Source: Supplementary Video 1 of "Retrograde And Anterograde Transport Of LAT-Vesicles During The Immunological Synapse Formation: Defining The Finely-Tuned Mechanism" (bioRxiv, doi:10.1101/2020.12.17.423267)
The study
The authors ask which trafficking proteins act at which step of the transport of LAT, a T-cell signalling adaptor found at the plasma membrane and in intracellular vesicles, when Jurkat T cells (human T-cell line) are activated through the T-cell receptor. GMAP210, a golgin, is one of the proteins tested.

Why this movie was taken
To follow LAT and GMAP210 together at the activating surface. A live Jurkat cell co-transfected with GMAP210-GFP and LAT-mCherry was placed on a dish coated with activating anti-CD3ε and anti-CD28 antibodies and imaged by TIRF at 37 °C, which shows only fluorescence close to the coated surface. Panels, by the labels in the frames: left GMAP210-GFP (green), middle LAT-mCherry (red), right merge (overlap yellow). The written caption gives the first two in the opposite order. One frame every 5 s; printed clock 00:00 to 10:00 (min:s), 121 frames. Scale bar 5 µm.

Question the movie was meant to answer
How are the LAT and GMAP210 signals distributed near the activating surface over time, and how do they relate to each other in position and movement?

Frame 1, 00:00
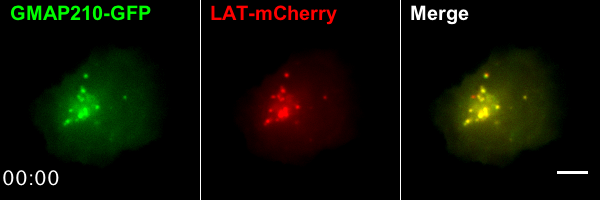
This Jurkat cell is already spread on the anti-CD3ε/anti-CD28 surface, with a footprint about 20 µm across that mimics one face of an immune synapse. LAT is a transmembrane adaptor. Once the T-cell receptor is engaged, ZAP-70 phosphorylates it, and it then gathers PLCγ1, Grb2 and other signalling partners. LAT sits both in the plasma membrane and in an intracellular vesicle pool that can be sent to the synapse. GMAP210 is known from other work as a long coiled-coil golgin of the cis-Golgi, anchored at one end and able to capture small, highly curved vesicles with the other. The experiment asks whether GMAP210 accompanies LAT near the activating membrane or stays at the Golgi.

At this moment both proteins concentrate in one off-centre cluster of compartments lying within the few hundred nanometres TIRF reaches, with scattered puncta around it and one farther out. No marker here identifies the cluster. It is probably vesicular membrane gathered near the centrosome rather than docked Golgi, because in earlier TIRF of such cells LAT overlapped GMAP210 but not the Golgi proteins GM130 or CTR433 (PMC6599081). Nearly every punctum carries both proteins. One beside the cluster has mainly LAT; another shows them slightly offset, as adjoining domains or through movement between exposures. Near the lower edge, a faint GMAP210 haze has no distinct LAT. Diffuse LAT across the footprint fits a plasma-membrane pool, and diffuse GMAP210 probably a cytosolic one.

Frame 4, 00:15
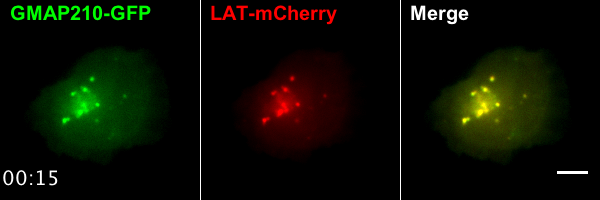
The LAT/GMAP210 compartments are mobile, and over these 15 s they carry both proteins together. The double-lobed structure at the upper part of the cluster compacts, then shifts outward by just over 1 µm and ends as a separate spot. The outlying punctum near the cell edge holds still at first, then moves about 1 µm inward. At the far end of the cluster, a small punctum approaches a brighter one and comes to lie against it; docking, fusion or simple proximity are all possible. LAT and GMAP210 make the same moves, which favours shared or tethered membranes over chance overlap. Stop-and-go shifts like these suggest intermittent microtubule-motor transport, though tracks are not labelled. The isolated punctum stays almost still, so some compartments are probably tethered.

The LAT-dominant spot noted at the start is no longer distinct by 5 s. It may have joined the neighbouring compartment, or its apparent separation may have come from movement between exposures, so it is weak evidence that the proteins separate. The footprint and diffuse LAT are essentially unchanged.

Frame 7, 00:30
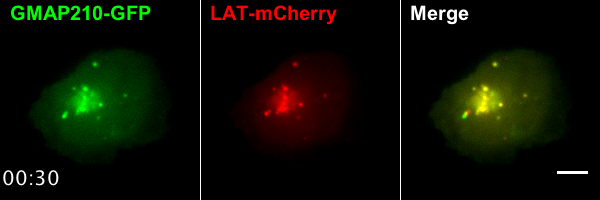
Compartments carrying both LAT and GMAP210 travel in both directions between the central cluster and the cell edge. The outlying punctum near the cell edge runs nearly 2 µm away from the cluster in 5 s, slows to about 1 µm in the next 5 s, then drifts slightly back. Meanwhile the body that had just left the upper cluster splits: most of it moves back and becomes indistinguishable from the core by 00:25, leaving a faint spot outside. The outward run, near 0.4 µm/s, and the slower returns fit microtubule motors of both polarities, such as kinesin and dynein.

At the far end, the small punctum that had come to lie against a brighter one pulls away toward the cluster by 00:20, so that contact was probably not stable fusion. Its LAT and GMAP210 signals look separated then, as do those of the outer punctum at 00:25 and the far-end pair at 00:30. Because stationary puncta stay superimposed and the outer one realigns within 5 s, movement between sequential exposures probably explains most of this; brief sorting into separate domains remains possible.

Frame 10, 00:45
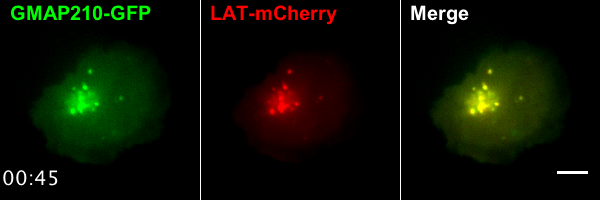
Traffic now runs mostly toward the central cluster, with LAT and GMAP210 still moving together. The bright far-end punctum is gone from its position by 00:35, just as the neighbouring part of the cluster enlarges and brightens, so it probably moved in, though that run falls between frames. A bright body protrudes there by 00:40 and stands apart at 00:45, which looks more like transient contact than complete fusion. The outer punctum also moves about 1.4 µm inward, and a faint spot beyond the cluster probably joins its margin. Such convergence fits dynein pulling toward microtubule minus ends, if the cluster surrounds the centrosome.

The isolated punctum, thought to be tethered, shifts about 0.7 µm toward the cluster, so any tether is temporary. In the outer punctum, LAT and GMAP210 separate, swap their relative orientation between 00:35 and 00:40, then nearly realign, strengthening the case for movement between exposures over fixed domains.

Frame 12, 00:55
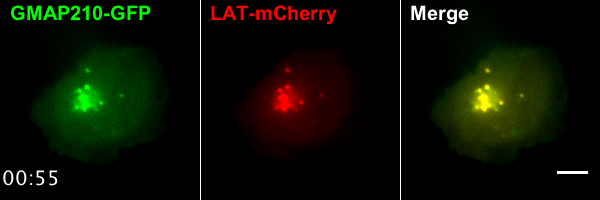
The LAT/GMAP210 compartments keep exchanging with the central cluster, and one reverses direction within seconds. The bright far-end body moves outward by about half a micrometre by 00:50. By 00:55 it is gone from there and a dimmer spot sits against the cluster, roughly 1.5 µm inward, so it was probably pulled back. This fits opposing kinesin and dynein on one membrane, and docking or fusion remains unresolved. At 00:50 its GMAP210 lies farther out than its LAT by about 0.6 µm, along the line of travel, as expected for movement between exposures, though stretching or transient sorting is possible.

At the cluster's upper margin, an elongated profile carrying both proteins reaches outward at 00:50, then a distinct spot remains at 00:55. This could be a tubule pinching off or a vesicle leaving.

The core becomes more compact and brighter for both proteins, through convergence or movement closer to the surface. Diffuse LAT barely changes, giving no sign of bulk delivery to the plasma membrane.

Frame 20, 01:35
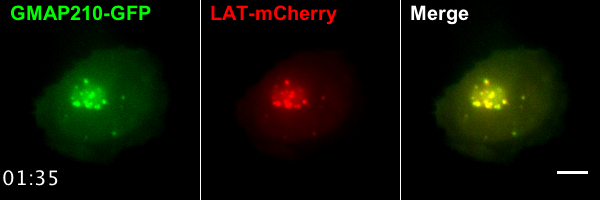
The bright core of the LAT/GMAP210 cluster, mostly one mass about 4 µm long, breaks into about six bodies by 01:35, although the cluster as a whole lengthens only from roughly 4.6 to 5.4 µm. A lobe at its far end protrudes by 01:00, joins a band along the cluster's lower margin by 01:15, and breaks into puncta by 01:35. This looks more like rearrangement of loosely linked compartments than their delivery to the plasma membrane, where diffuse LAT does not rise.

The outer punctum is gone by 01:00, and a faint smudge lies near its last position at 01:05, so it has probably risen out of the evanescent field. The upper-margin body moves about 2 µm outward from 01:15 to 01:30 and 1 µm back by 01:35. Its LAT appears to lead both ways, which strengthens movement between exposures over fixed domains.

Near the lower edge, a punctum bearing both proteins sharpens at 01:00 beside the GMAP210 haze that has lain there since the start without distinct LAT. It blurs at 01:20 and sharpens again nearly in place, probably bobbing toward and away from the surface, so disappearance alone cannot show fusion. A dimmer punctum with both proteins creeps about 3 µm along this edge in 40 s, far slower than the motor-like bursts.

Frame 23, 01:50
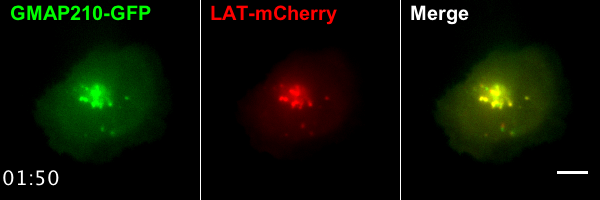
The LAT/GMAP210 compartments converge again, partly reversing the earlier spreading, and the whole group slides sideways. The upper-margin body pauses at 01:40 and is gone by 01:45, when the core gains a lobe on that side, so it probably moved in. The body at the far end of the lower margin shifts about 1.2 µm toward the core over the 15 s and stays distinct. Much of that is shared motion: the cluster's centre moves nearly 1 µm the same way relative to the cell outline, and the body on the opposite margin moves about 1 µm farther out. This fits a shift of the underlying centrosomal or Golgi-associated membrane, with some added gathering by dynein; the brighter core could also reflect sinking into the evanescent field.

At 01:45 LAT lies ahead of GMAP210 in that lower body, along its path, matching earlier offsets and supporting GMAP210 being imaged first. By that reading, a newly visible punctum between the lower edge and the cluster, with LAT about 0.6 µm closer to the cluster, is heading inward. Another, near the lateral edge at 01:45, was probably moving outward and is gone by 01:50. Diffuse LAT does not rise, so its loss is not evidence of fusion.

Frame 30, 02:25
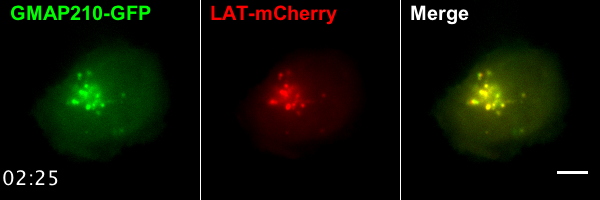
The LAT/GMAP210 cluster gathers into a single bright mass under 4 µm long by 02:00, then loosens into about seven bodies by 02:25, sending membrane outward on three sides. By 01:55 the lower bodies meet the core. At the same time the LAT-leading punctum vanishes and a new one appears about 2 µm inward, at the cluster's lower margin, as predicted if GMAP210 is imaged first.

From 02:10 to 02:25 an upper body carrying both proteins moves about 1.7 µm outward and, with a companion, stands clear of the core. At roughly 0.1 µm/s, this suggests interrupted motor transport or a shifting underlying membrane. The far-end body waits, then moves over 1 µm outward in the last 5 s, LAT again ahead.

The isolated punctum dims to about a third at 02:05 in both proteins, almost in place, and recovers by 02:20, so it probably rose briefly from the surface. From 02:15 a thin strand carrying GMAP210 and fainter LAT extends toward it. The strand is probably a membrane tubule drawn along a microtubule, although a fast vesicle could smear similarly; its persistence favours a tubule. Diffuse LAT stays unchanged, so the opening again looks like redistribution rather than bulk delivery.

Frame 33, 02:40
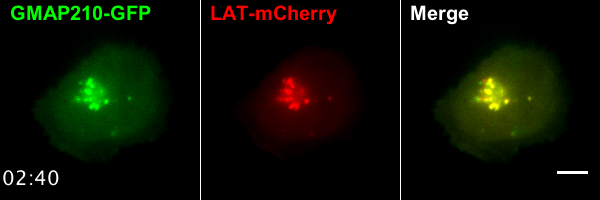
The LAT/GMAP210 compartments gather again, with the three-sided opening mostly reversed in 15 s. One upper body leaves its outer position by 02:30, as two spots appear at the upper margin of the core. In the remaining one LAT lies nearer the core than GMAP210, and by 02:35 it is gone and the upper core is larger. The offset thus predicted inward travel again, supporting GMAP210 being imaged first. The far-end body moves inward by about 1 µm, and the lower bodies close up. Grouped lobes remain resolvable, so this looks like clustering, probably dynein-driven, without proof of fusion.

The isolated punctum instead moves about 1 µm away from the cluster, carrying both proteins. The strand shortens or fades without reaching it, so there is no sign of a membrane connection. Near the lower edge, the punctum carrying both proteins crosses the GMAP210 haze, shifting about 1 µm early and then slowing. The haze stays put with little LAT, showing that composition varies among structures. Diffuse LAT is unchanged.

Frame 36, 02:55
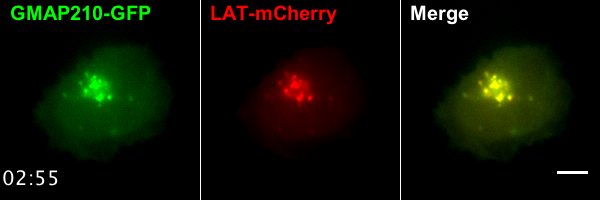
The cluster launches a carrier bearing both LAT and GMAP210 toward the nearby cell edge while its own core gathers. A fine profile reaches outward from the cluster's lateral margin at 02:45. By 02:50 a smeared signal lies about 2–3 µm beyond the margin, with LAT about 1 µm ahead. By 02:55 GMAP210 has barely advanced and fainter LAT lies on the inner side, suggesting the carrier has turned back. This fits a kinesin run followed by dynein, possibly along a drawn-out tubule. The lateral offset at 02:40 would have predicted inward movement instead, so that cue is not infallible in a crowded cluster.

The isolated punctum dims abruptly in both proteins by 02:45 and stays dim almost in place. It has probably risen out of the evanescent field; no LAT spreads around it, so fusion is not supported.

In the last 5 s the core lobes draw together, the lower one shifting over 1 µm, leaving small puncta around the margin. Diffuse LAT is unchanged.

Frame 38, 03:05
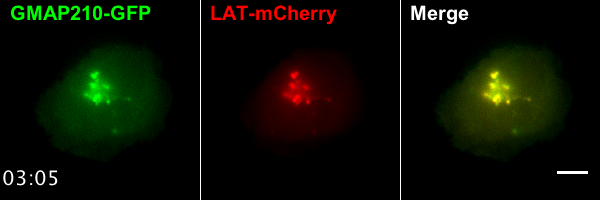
The LAT/GMAP210 membranes gather briefly, then reopen and reconnect toward the isolated punctum. By 03:00 several small marginal puncta are gone as the core tightens, and the lateral carrier has vanished too. Its return was suggested by the inner LAT signal, but no inward track is seen, so it may simply have left the evanescent field. By 03:05 the core has loosened into an elongated group, with a bright upper lobe about 1 µm farther out. The cluster's centre now lies about 2 µm from its starting place relative to the cell outline, so the membranes have been repositioned as a group, perhaps with the centrosome.

The isolated punctum, still faint at 03:00, brightens in both proteins with little lateral movement. This supports the earlier inference that it rose away from the surface rather than fusing. A thin strand carrying LAT and GMAP210 now runs between it and the cluster's margin. That weakens my earlier reading that nothing linked them: an intermittent tubule along a stable microtubule seems likely, though membrane continuity is unproven. A punctum with some LAT still lies over the stationary GMAP210 haze near the lower edge. Diffuse LAT is unchanged.

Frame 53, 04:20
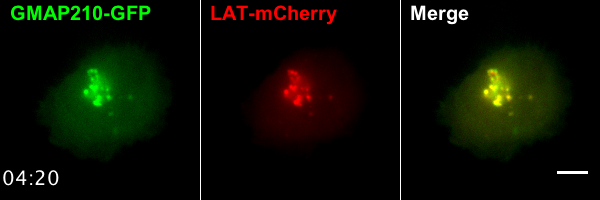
The LAT/GMAP210 cluster keeps remodelling around fairly stable landmarks. Its upper arm rejoins the core by 03:20, reaches out again through 03:55, shortens by 04:10, and extends as a hooked profile at 04:20. This fits repeated motor pull on loosely linked membrane, perhaps tubular. In the hook, GMAP210 lies outside LAT, through movement between exposures or local sorting. At 04:10 a lateral body has LAT on the core-facing side, and by 04:20 both proteins coincide near that LAT position, favouring movement.

The isolated punctum and its partner at the cluster margin hold nearly still while their strand fades, consistent with intermittent traffic along a lasting track.

Near the lower edge, a punctum carrying both proteins shuttles. At 03:15 it stands about 2 µm inward of the GMAP210 haze, by 03:20 it is back beside it, and between 03:30 and 03:40 it runs about 1.7 µm inward again, then nearly stops. LAT lies on the inward side at 03:15 and 03:35, as expected if GMAP210 is imaged first. The haze stays behind without distinct LAT, so it is a separate structure. Diffuse LAT is unchanged.

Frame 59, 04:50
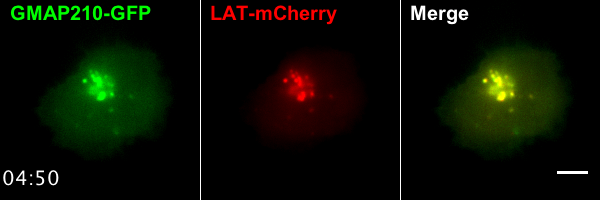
The LAT/GMAP210 cluster draws its upper hook back into a thicker body, then breaks that end into separate compartments. The arm shortens and thickens through 04:40, is brightest around 04:45, and by 04:50 is several puncta carrying both proteins. This could be tubule retraction followed by fragmentation, or vesicles gathering and dispersing. The lateral body moves nearly 2 µm along the cluster's margin toward this upper end, mostly after 04:35, without being absorbed, so it is probably a separate carrier under motor pull. The lower lobe splits into puncta at 04:35 but is compact again by 04:45, suggesting reversible clustering, with fusion unresolved.

The isolated punctum nearly vanishes in both proteins at 04:40, then returns in place, which again supports a brief rise from the surface over fusion. Near the lower edge, the GMAP210-rich haze appears as small neighbouring puncta at 04:40 and as one sharper spot by 04:50, with little LAT. This fits more than one structure there. Diffuse LAT is unchanged.

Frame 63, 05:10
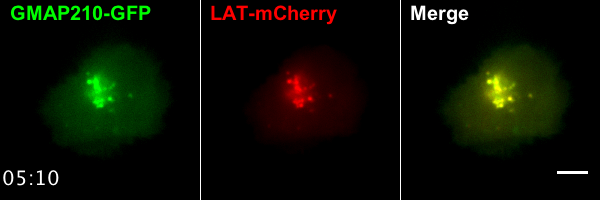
The LAT/GMAP210 cluster loosens into smaller, partly tubular membranes. Its rounded lower lobe breaks into puncta by 05:00, and the upper core stretches into a narrow strand with a side arm, seen again at 05:10. Motor pull on linked membrane or separation of clustered vesicles would both fit, with scission unproven.

The lateral body creeps about 0.8 µm toward the cell edge by 05:00, pauses, then moves 1.4 µm back beside the core by 05:10. LAT lies on its outer side while it travels outward, again as expected if GMAP210 is imaged first.

A LAT-weighted haze persists along one side of the core from 05:00, too long for an exposure delay alone. It may be LAT-bearing membrane with less GMAP210, perhaps deeper in the cell. Small, dim puncta scattered toward the lower edge look LAT-weighted, but the brighter ones have GMAP210 at the same place or within about half a micrometre, so they are probably carriers of both proteins, some of them moving between exposures.

The isolated punctum and its marginal partner stay put, while the GMAP210-rich haze fades. Diffuse LAT is unchanged.

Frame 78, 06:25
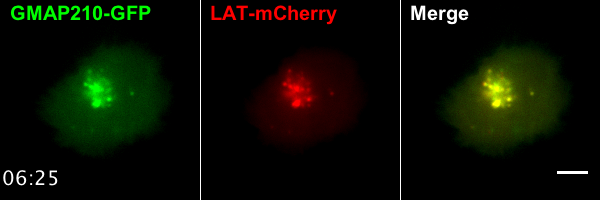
The LAT/GMAP210 cluster throws its upper end outward, gathers it, and ends as a rounded lower body beneath a looser spray of puncta. By 05:20 a beaded upper arm reaches toward the nearby cell edge, and by 05:35 two puncta carrying both proteins stand beyond it. By 05:50 they are no longer separate and the upper body is thicker, so they were probably pulled back, although their return falls between the frames. That body loosens by 06:00, regroups by 06:10 and is dispersed again at 06:25. Reversible motor pull on clustered vesicles or linked tubules still fits best.

The lower lobe behaves differently: its puncta compact into a large bright body by 06:10 that persists at 06:25, through tighter packing, fusion or closer approach to the surface.

The isolated punctum and its marginal partner largely hold position. Small puncta recur toward the lower edge and reach the lateral edge; most carry GMAP210 beside or on top of their LAT, so they look like carriers of both proteins rather than LAT alone. The GMAP210 haze there stays in place without LAT. Diffuse LAT does not visibly rise.

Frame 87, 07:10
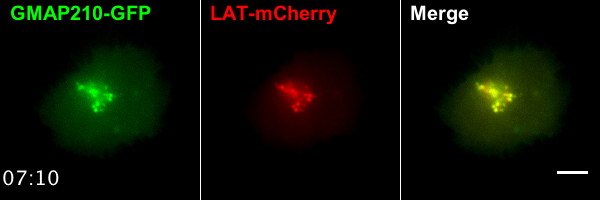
The LAT/GMAP210 cluster gathers into two bodies, then pulls apart into a tapered arm and a group of small compartments. The upper spray packs into a dense body by 06:50. Meanwhile the rounded lower body stretches toward a neighbouring punctum, forming a beaded bar about 4 µm long by 07:00. By 07:10 this bar is separate puncta carrying both proteins, which favours tight packing over stable fusion for that lower body, though fission remains possible. The upper body now tapers about 1.5 µm farther toward the cell edge, probably a tubule or line of vesicles under motor pull.

The isolated punctum falls to about half by 07:00, revives at 07:05, then drops to about a third in 5 s, in both proteins and almost in place. A step like that fits withdrawal from the evanescent field better than slow emptying or bleaching.

A faint punctum toward the lower edge keeps both proteins through 06:55. One other dim LAT spot, between there and the cluster, has little GMAP210 at 06:45; it is the best candidate so far for a LAT carrier without GMAP210, but it is too brief to track. Diffuse LAT does not rise.

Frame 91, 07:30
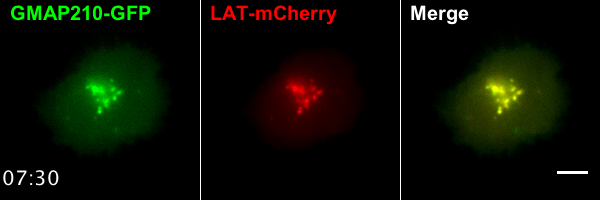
The LAT/GMAP210 cluster draws its upper arm inward while its other side opens. The tapered arm toward the nearby edge retracts almost 2 µm into a broad body by 07:15. An outer spot separates briefly at 07:20, then a compact bright core remains with a small neighbour. On the opposite flank, paired compartments move outward and separate into several bodies, the outermost advancing about 1.5 µm between 07:15 and 07:30. The centre of the cluster moves about 1 µm toward that flank while the cell outline stays still, so part of this is a shift of the whole membrane group; the separation of bodies adds independent motor pulls.

A faint LAT punctum well outside the cluster is faster: it moves about 1 µm from 07:20 to 07:25, then over 2 µm by 07:30, toward the lateral part of the cell. If it is one carrier, that speed, near 0.5 µm/s, fits microtubule transport. At 07:30 GMAP210 is visible about 0.6 µm from its LAT, so it probably carries both proteins.

The isolated punctum remains weakly visible in place, arguing against complete emptying. The GMAP210 haze near the lower edge stays put with little LAT, and diffuse LAT does not rise.

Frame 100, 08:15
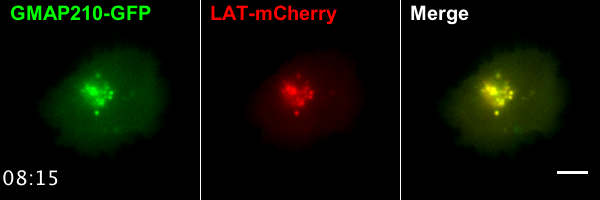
The LAT/GMAP210 cluster sends one carrier outward, leaves it nearly parked, then takes it most of the way back. By 07:35 a punctum bearing both proteins stands about 1.2 µm beyond where the cluster's bright lower tip lay at 07:30, with a smaller body left at the tip. It is probably the body that occupied that tip, as its brightness matches, although a faint spot was already there. It creeps only about 1 µm farther by 08:00, then returns about 2 µm inward by 08:10 and stops just short of the core at 08:15. Kinesin then dynein on one carrier, with a pause between, would explain this. It stays compact and keeps both proteins, so it neither fused nor lost its GMAP210. At 08:05 LAT lies about half a micrometre ahead on the core-facing side as the return begins, as expected if GMAP210 is imaged first. The same offset at 07:40, during net outward movement, shows that it is only a rough guide to direction.

The cluster's lower arm forms a hook, then two short prongs by 08:00, and is drawn into a rounder core by 08:15. The opposite-flank group also closes in by over 1 µm late on, while a small body carrying both proteins stands off the upper margin. Diffuse LAT does not rise.

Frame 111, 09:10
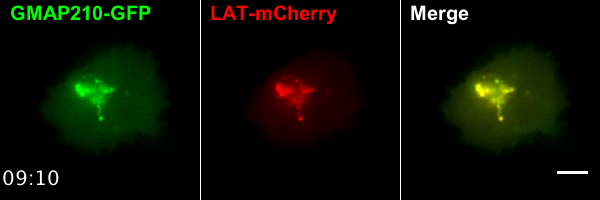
The LAT/GMAP210 cluster keeps pulling the same carrier in and letting it out. The carrier creeps about 0.6 µm outward by 08:35, snaps back over 1 µm in 5 s to cap a beaded prong of the core, holds there through 08:50, and is already out again at 08:55. A thin strand carrying both proteins links it to the core at 08:35 and more clearly at 09:10. I earlier called it released, but it may instead be the tip of a tubule extended by kinesin and withdrawn by elastic recoil or dynein. Repeated runs on one microtubule also fit.

The opposite lobe stretches into a thick arm by 08:50, compacts by 09:00, then shifts about 1 µm toward the nearby edge and brightens, leaving the cluster three-armed.

Near the lower edge, a punctum, probably a single carrier, bears both proteins and wanders sideways until 09:00, as expected if peripheral LAT carriers usually travel with GMAP210. The GMAP210 haze beside it stays put with little LAT. Diffuse LAT does not rise.

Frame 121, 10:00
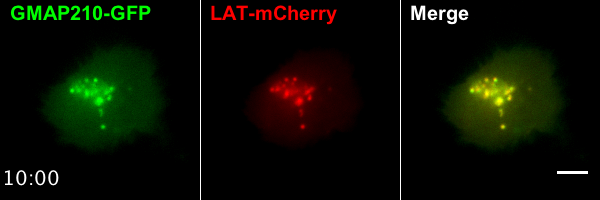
The LAT/GMAP210 cluster ends the movie broken into many small compartments. The bright lobe toward the nearby edge splits into puncta by 09:25, and its outermost piece lies about 1 µm farther out by 10:00. Quick dispersal again favours packed, separable carriers over stable fusion.

On the opposite side, the carrier is already two bodies at 09:15, a bright one slightly inward and a dim one beyond. A bright body stands farther out at 09:20; by 09:25 one lies over 1 µm inward on a beaded prong, with a fainter spot beyond it. From 09:35 an inner and a faint outer spot coexist; by 10:00 one bright punctum lies between their positions. My single tubule tip is therefore too simple: several carriers probably share one microtubule track, possibly with thin membrane between them, and identities are uncertain. At 09:50 and 09:55 LAT and GMAP210 split in several bodies, by up to about 0.9 µm in the outermost one, but largely realign by 10:00.

Over ten minutes both proteins mostly share compartments and movements, apart from the stationary GMAP210 haze. Diffuse LAT never visibly rises, so the movie supports co-transport near the activating surface but shows no clear delivery into the plasma membrane.

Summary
In this spread, activated Jurkat cell, LAT occupies a diffuse pool, probably plasma membrane, and bright intracellular compartments that also carry GMAP210. Most of these form one off-centre cluster, probably pericentrosomal vesicles rather than docked Golgi, since LAT did not overlap GM130 in TIRF elsewhere (PMC6599081); no marker identifies it here. The bright core repeatedly gathers (02:00, 03:00, 06:10) and opens (01:35, 02:25, 03:05, 07:10), and is most fragmented at 10:00. The cluster's overall outline changes less, and it wanders by 1–2 µm as a group relative to the cell (01:50, 02:55, 07:30), perhaps with the centrosome. Carriers leave and return in bursts of about 0.4 µm/s (00:20, 01:55, 08:10) or creep, pause and turn back (07:40–08:15), as expected of opposing microtubule motors. Thin strands appear at 02:25, 03:05 and 09:10, suggesting tubules or lines of vesicles along microtubules. Compartments that merged visually often separated again, so packing explains the clustering better than stable fusion. Diffuse LAT falls slightly in the first minute and never visibly rises, and no punctum is seen spreading into the membrane as it disappears.

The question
The movie answers this partly. LAT and GMAP210 share nearly all bright compartments near the activating surface and move together for ten minutes: about 87% of LAT peaks have a GMAP210 peak within 0.5 µm, against 14% when one channel is displaced. Brief separations mostly realign; LAT lies slightly more often ahead, so exposure order probably explains them, though weakly. In the study's companion cells, LAT overlaps VAMP7 almost as well and Rab6 much less. The clearest exception is a stationary GMAP210 haze near the lower edge with no distinct LAT; most dim peripheral LAT spots prove to carry GMAP210, so GMAP210-poor carriers remain unproven. GMAP210 therefore appears to accompany LAT. Elsewhere, silencing GMAP210 reduces LAT at the synapse and GMAP210 captures VAMP7 vesicles (PMC6599081), but whether it transports, captures or tethers LAT membranes cannot be told from this one cell. LAT delivery is not shown, though bleaching or the large diffuse pool could hide small additions.

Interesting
1. GMAP210, known as a cis-Golgi golgin, rides mobile peripheral carriers. Overexpression could misplace it, but endogenous GMAP210 also overlapped LAT in fixed cells (PMC6599081), and the LAT-free haze argues against simple bleed-through. I am confident of the co-movement, less of its meaning; endogenous tagging and simultaneous two-channel imaging would test it.

2. The isolated punctum stays near one site, dims and returns (02:05–02:20, 02:45–03:05, 04:40–04:50), drops abruptly at 07:10 and recovers only partly. It is intermittently linked to the cluster by a strand, and may be a docking site on a stable microtubule. I am moderately confident; labelled microtubules, low-dose nocodazole and photobleaching the strand would test track versus continuous membrane.

3. LAT forms no clear clusters independent of GMAP210 compartments, although T cells form LAT microclusters within seconds of contact, before vesicles arrive (PMC5964120). This cell may be past that phase, or clusters may be too dim. Confidence is low; imaging from first contact with ZAP-70 and phospho-LAT staining would decide.

